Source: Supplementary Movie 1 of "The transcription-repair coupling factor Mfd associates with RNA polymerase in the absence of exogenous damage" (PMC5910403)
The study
The authors use single-molecule fluorescence imaging in living Escherichia coli to study Mfd, a DNA-repair factor that acts on RNA polymerase stalled on DNA. They ask where Mfd is in the cell and how long it stays bound, and compare normal cells with mutants and drug-treated cells.

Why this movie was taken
It is the basic recording of the tagged strain (mfd-ypet, HH024), in which Mfd fused to the yellow fluorescent protein YPet is made from its own chromosomal gene and promoter. As far as the paper says, the cells have no drug or UV treatment; they grow in rich medium in a flow cell at 30 °C. There is one panel and one channel: the grey signal is Mfd-YPet under continuous 514-nm laser light, and its brightness depends on the state of the fluorophore as well as on the protein. Yellow lines are cell outlines, drawn from a bright-field image; DNA is not labelled. Frames are 100 ms each (10 per second), with the clock printed from 0 to 4900 ms. Scale bar 2 µm.

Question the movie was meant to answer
How is the Mfd-YPet signal distributed inside the cells, and how does it behave from frame to frame during continuous illumination?

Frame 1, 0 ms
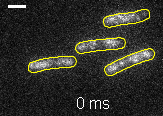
Each of these four *E. coli* cells carries a working pool of Mfd, a DNA translocase that patrols transcription. From other work, Mfd binds RNA polymerase stalled at a lesion or other obstacle, uses ATP to push on the DNA behind it, and either restarts the polymerase or strips it off. At lesions it also recruits UvrA and UvrB to begin excision repair. Because Mfd-YPet is made from its native promoter, the signal should reflect roughly normal amounts, and in these untreated cells any engagement would be with polymerases that stall or pause during ordinary growth.

At the start, so many fluorescent Mfd molecules overlap that they cannot be told apart. They fill much of each cell unevenly, in broad bright patches. Signal dips near the middle of two cells and is weak at one pole of another. The cells are about 5 µm long, so the patches probably follow separated nucleoids, with Mfd spending much of its time on or among DNA, but DNA is unlabelled and noise adds to the graininess.

Diffusing molecules blur within 100 ms, whereas bound ones can form spots. Continuous laser light will thin the emitting population by bleaching or dark states, so later dimming need not mean Mfd is lost or has unbound.

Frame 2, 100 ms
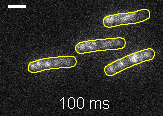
Mfd's emitting pool is already thinning unevenly, while part of its pattern holds. Total Mfd-YPet signal falls by only about a tenth from one exposure to the next, but two neighbouring cells each lose roughly a quarter of it from one half while the other half stays bright. The cell nearest them dims at both ends but keeps compact bright patches along its middle.

The cells cannot have degraded Mfd this fast. Some YPet has probably bleached or entered a dark state, while free Mfd, which could plausibly diffuse several hundred nanometres in 100 ms, has shifted elsewhere. Such lopsided change suggests that few molecules make up each patch, so chance losses and movements count.

The nucleoid reading is neither confirmed nor excluded. Some patches change, but several local peaks stay within about 0.2 µm, including one in the edge cell and one just off midcell in the cell lying between the others. These could be Mfd held on DNA, perhaps with RNA polymerase, but overlapping molecules and noise could look the same over two frames; persistence in place would favour binding.

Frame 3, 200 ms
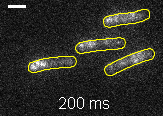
Mfd redistributes within single cells, and its visible signal is lost at different rates. The cell that held compact patches along its middle dims by about a quarter in this one frame, whereas the edge cell and one lopsided neighbour hardly dim. In the dimming cell, the sharpest patch fades and the brightest broadens. Overlapping mobile molecules would do this, but so would bound ones whose YPet bleached, so it does not settle my suggestion that these were Mfd held on DNA.

The two lopsided neighbours keep the same bright half, and in one of them it brightens toward the pole. Bleaching cannot add signal, so Mfd probably moved in or into focus, or YPet left a dark state, though noise contributes. The lasting imbalance fits slow mixing: Mfd slowed by brief DNA contacts could take more than a second to even out between cell halves, and one nucleoid could hold more by chance.

A small spot near the dim pole of the other lopsided cell, already faint at 100 ms, is now clearer. It could be one slowed or bound Mfd, but two frames cannot show that.

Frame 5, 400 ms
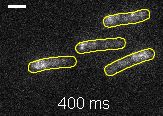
Mfd is showing two behaviours: much of the emitting pool keeps shifting, while some local signals stay put. In the cell that had compact patches along its middle, the brightest point switches by about 0.7 µm toward one pole at 300 ms, but a weaker peak remains near the old place through 400 ms. This is therefore better read as one patch dimming while another brightens, through movement, bleaching or recovery from dark states, than as one patch travelling. In the brightest lopsided cell, signal gathers into a compact focus at 300 ms and is diffuse again by 400 ms, as expected from chance overlap or a very brief contact.

The spot near the dim pole of the other lopsided cell fades into its surroundings by 300 ms. Better candidates for Mfd held on DNA, perhaps with RNA polymerase, are peaks that have held their place since the first frames: one near that cell's opposite pole, which sharpens as the signal around it thins, one just off its midcell, and one in the edge cell. Crowding still allows overlapping molecules.

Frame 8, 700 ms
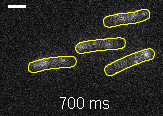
Mfd's emitting pool keeps shrinking, and beneath its moving part a few sites now hold signal longer than chance overlap should. In the cell lying between the others, a spot just off midcell stays within about 0.3 µm through nearly every frame so far. A peak in the edge cell has done the same, and in the outlying cell a spot in the dim half, first seen at 300 ms, is lost at 500 ms and returns to the same place at 600 and 700 ms. Mfd held on DNA, perhaps by stalled or paused polymerase, fits these sites; the gap could be one YPet blinking, though successive molecules remain possible while the cells are crowded.

The polar spot I favoured earlier, in the cell between the others, does not hold: by 500 ms it is diffuse, at 600 ms a patch lies about 0.6 µm farther in, and by 700 ms that too has spread. Mobile molecules or a brief contact fit better there.

In the edge cell, a bright polar patch dwindles to one small spot at 600 ms, which vanishes by 700 ms. Its last emitter may have bleached, gone dark or moved off.

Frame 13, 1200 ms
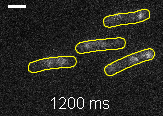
Mfd in the outlying cell now gives good evidence for a held molecule. The spot in its formerly dim half stays in one place, to about 0.1 µm, in every frame from 700 to 1200 ms, although its surroundings blur it at 1100 ms. Mfd bound to DNA, perhaps with a paused RNA polymerase, fits this; free Mfd should have left within a frame or two. Around it the other signal keeps shifting, and the balance that favoured the opposite half moves past midcell by 1200 ms.

Similar sites last elsewhere until about 1000 ms: the one just off midcell in the cell between the others, and the one in the edge cell, where a sharp focus then appears about 0.9 µm farther toward the pole at 1100 to 1200 ms. In the cell that stays brightest toward one pole, a spot near midcell recurs in all these frames but wanders by roughly 0.3 µm, so slow movement of a bound site or successive molecules are both possible.

By contrast, the sharp polar focus at 800 ms in the cell between the others spreads within 100 ms, as a very brief contact or overlap would.

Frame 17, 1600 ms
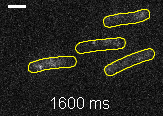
Mfd's best-held focus so far ends in this interval, while the mobile pool keeps reshaping each cell. In the outlying cell the fixed spot stays in place through 1500 ms and is gone at 1600 ms, although the cell as a whole has not dimmed. It has been seen in ten consecutive frames, much longer than a free molecule should stay. A sudden end fits one YPet bleaching or going dark, or Mfd letting go; the movie cannot choose. A second spot in the opposite half recurs within about 0.2 µm from 1300 to 1600 ms, so the two halves, perhaps two nucleoids, may each hold Mfd.

In the cell between the others, a spot reappears from 1400 ms and by 1500 to 1600 ms lies where the earlier near-midcell spot was, so Mfd may have stayed there while its YPet blinked, or a busy site may have captured another.

In the cell that stayed brightest toward one pole, the polar signal is gone by 1400 ms, the brightest remaining spot lies about 0.5 µm farther poleward at 1500 ms than at 1400 ms, and the cell is dim and nearly even at 1600 ms. Its long imbalance therefore was not a fixed store.

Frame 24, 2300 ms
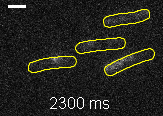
Mfd continues to roam, and two cells now show that lost signal can return. The cell that had become dim and even brightens by about half from 1600 to 2000 ms, drops back, and by 2300 ms has one half clearly brighter. The cell between the others also brightens by over half from 1700 to 2000 ms and then fades. New synthesis is too slow to explain this, so YPet probably left dark states or Mfd moved into focus. Dimming is therefore partly reversible.

In the cell between the others, the spot just off midcell stays within about 0.3 µm until 2000 ms, as held Mfd would, whereas a sharp spot nearer one pole at 2000 ms lasts one frame. In the edge cell, a polar spot recurs within about 0.2 µm up to 2000 ms, then signal appears about 0.4 µm inward, then farther, and is gone by 2300 ms. Release followed by diffusion fits, but so do successive molecules.

In the outlying cell, the compact spot at 1600 ms is gone by 1700 ms. Midcell signal sharpens then, fades to a diffuse patch, and sharpens again at 2200 to 2300 ms, shifting about 0.2 µm. Repeated short encounters or a blinking bound molecule could do this.

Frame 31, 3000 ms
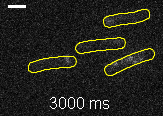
Mfd's emitting pool is now sparse enough in the outlying cell to give the best candidate yet for a held molecule. Its midcell signal is gone by 2400 ms. Signal then gathers about 1.3 µm toward the pole facing its neighbours, is compact at 2500 ms, and recurs within roughly 0.3 µm through 3000 ms while the rest of the cell is nearly dark. Free Mfd should have spread through that half, so a DNA contact, perhaps at a paused RNA polymerase, is plausible. Still, the signal broadens at 2800 ms and is faint at 2900 ms, so slow diffusion or replacement by successive molecules remains possible.

Elsewhere mobility dominates. In the cell between the others, a faint spot shifts about 1 µm poleward from 2400 to 2800 ms, more like slowed diffusion than one fixed site, then fades to near noise. In the brightest cell, Mfd favours one half until 2800 ms, then spreads through midcell and into the other half by 3000 ms, so that renewed imbalance was also temporary.

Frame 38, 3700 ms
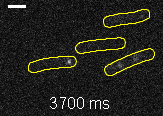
Mfd in the outlying cell now gives its sharpest focus so far, but probably not through one steadily visible binding event. The candidate I favoured fades at 3100 ms and is almost gone by 3200 ms. A faint spot is back in the same region by 3300 ms, becomes clearer from 3500 ms, and is compact and brightest at 3700 ms, about 0.3 µm from its position at 3000 ms. A held Mfd that blinked or left focus could do this, as could a new molecule captured nearby. The sharpening suggests slower motion, though a second emitter could add brightness.

In the brightest cell, midcell Mfd spreads out by 3200 ms. A spot then recurs within roughly 0.2 µm from 3500 to 3700 ms in one half, and another appears about 1.9 µm away. Two nucleoids could each be holding Mfd, but only the first spot persists over these frames. The edge cell still emits about as much in total as the outlying cell, but diffusely, with a faint spot only at 3300 to 3400 ms, so most of its visible Mfd appears mobile. The cell between the others is the dimmest and near background.

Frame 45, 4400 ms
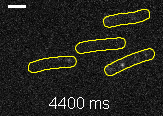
Mfd in the outlying cell now gives the movie's strongest evidence for stable binding. Its focus stays compact within about 0.1 µm from 3700 to 4300 ms, whereas free Mfd should have spread through much of that half of the cell. A DNA-held complex, probably with a paused RNA polymerase, fits better than repeated captures, though polymerase is unseen. At 4400 ms it drops to about half its brightness without moving. This is consistent with one YPet going dark partway through the exposure, but release remains possible, so the visible duration need not be the binding time.

In the brightest cell, the persistent spot lasts to 3800 ms, is nearly lost at 3900 to 4000 ms, and is bright again by 4100 ms within about 0.1 µm of where it was. It then stays through 4400 ms, drifting by only about 0.2 µm. The return to the same place favours a bound Mfd whose YPet blinked, although recapture at the same site remains possible. In the cell between the others, a spot seen only at 4000 ms is gone by 4100 ms, more like a passing contact.

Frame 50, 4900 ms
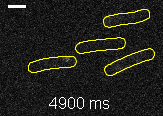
Mfd ends the movie as a sparse emitting population in which two local signals outlast ordinary mixing, although neither proves an unbroken contact. In the outlying cell, the focus that halved at 4400 ms returns to full brightness within about 0.2 µm at 4500 to 4600 ms. Permanent bleaching of a lone emitter is therefore an unlikely cause of that drop; a blink by held Mfd fits better, though recapture remains possible. It then dims at 4700 ms, broadens, and lies roughly 0.2 to 0.3 µm inward by 4900 ms, as release, slow movement of the bound site or a second molecule could produce.

In the brightest cell, the spot that has recurred since 4100 ms stays within about 0.2 µm until 4800 ms, which suggests a DNA contact, perhaps with a paused polymerase. It is lost by 4900 ms, so bleaching and unbinding cannot be separated. A much fainter signal about 1.8 µm away also keeps its place, so a second site may hold a little Mfd. In the edge cell, a diffuse patch at 4500 ms weakens at 4600 ms and is gone by 4700 ms, while a small spot sharpens near the other pole, as mobile or briefly held Mfd would appear.

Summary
Mfd is a DNA translocase that, in other work, finds stalled RNA polymerase and restarts or removes it. Made at about native levels here, it shows two behaviours: a shifting pool and a set of local signals that stay in place. At 0 ms, emitters fill all four cells in uneven patches; compared with the late single spots, there are probably only about twenty per cell. From 100 to 1600 ms the patches dim and shift, but some sites persist. One in the outlying cell is fixed from 600 to 1500 ms, one in the cell between the others recurs from 0 to 2000 ms with gaps, and one in the edge cell lasts to 1000 ms.

Laser light thins the emitting pool, with signal falling to about a third in 1.4 s. Recovery in two cells at 2000 ms shows that dimming is partly reversible. Once signal is sparse, a focus in the outlying cell stays compact from 3700 to 4300 ms and returns after halving at 4400 ms. Another, in the brightest cell, holds nearly one place from 3500 to 3800 and 4100 to 4800 ms. These are probably Mfd held on DNA, but neither polymerase nor DNA is visible.

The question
The movie largely answers this. Distribution: Mfd-YPet starts throughout the cells in patches (0 ms), redistributes while dimming (400, 1600 ms), and ends as faint, sparse signal (4900 ms). Frame to frame, diffuse signal changes quickly while localised signal can hold within 0.1 to 0.3 µm for up to a second or more, best seen at 600–1500 and 3700–4300 ms. This fits a mixture of DNA-bound and freely diffusing Mfd, as described in other work on Mfd-YPet (PMC7083905). Less clear are the bound fraction and the binding time: overlap hides spots early, noise limits them late, and bleaching, blinking, release and recapture cannot be separated. In other work, bound Mfd lasts about 18 s in normal cells (PMC7083905), far longer than YPet survives here, so the end of a spot need not mean Mfd let go. Nor does the movie show what Mfd binds.

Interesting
First, the outlying cell's late signal returns by 4900 ms to roughly its 3000 ms position. This could be one blinking, bound Mfd moving with its chromosomal site, or a busy transcription region capturing several. Confidence is moderate for confinement, low for its cause. Test with spaced exposures, labelled polymerase, rifampicin and an Mfd mutant unable to bind polymerase. A companion recording of Mfd(L499R) shows few spots that hold their place this long, but its cells are much brighter, so that comparison is only suggestive.

Second, the two cell halves can stay unequal for about a second. DNA contacts might slow or hold Mfd, and fixed sites within the halves support this, but free diffusion over 5 µm could also take one to several seconds, and twenty emitters split unevenly by chance; confidence is low to moderate. Millisecond tracking, and half-cell bleaching with and without the DNA- or polymerase-binding surfaces, would test it.

Third, the brightest cell still emits widely at 3000 ms while the cell between the others is less than half as bright. Cells might differ in Mfd number or bound fraction, though focus, illumination and chance could suffice; confidence is low. Counting molecules across many cells, against cell-cycle stage, would test this.

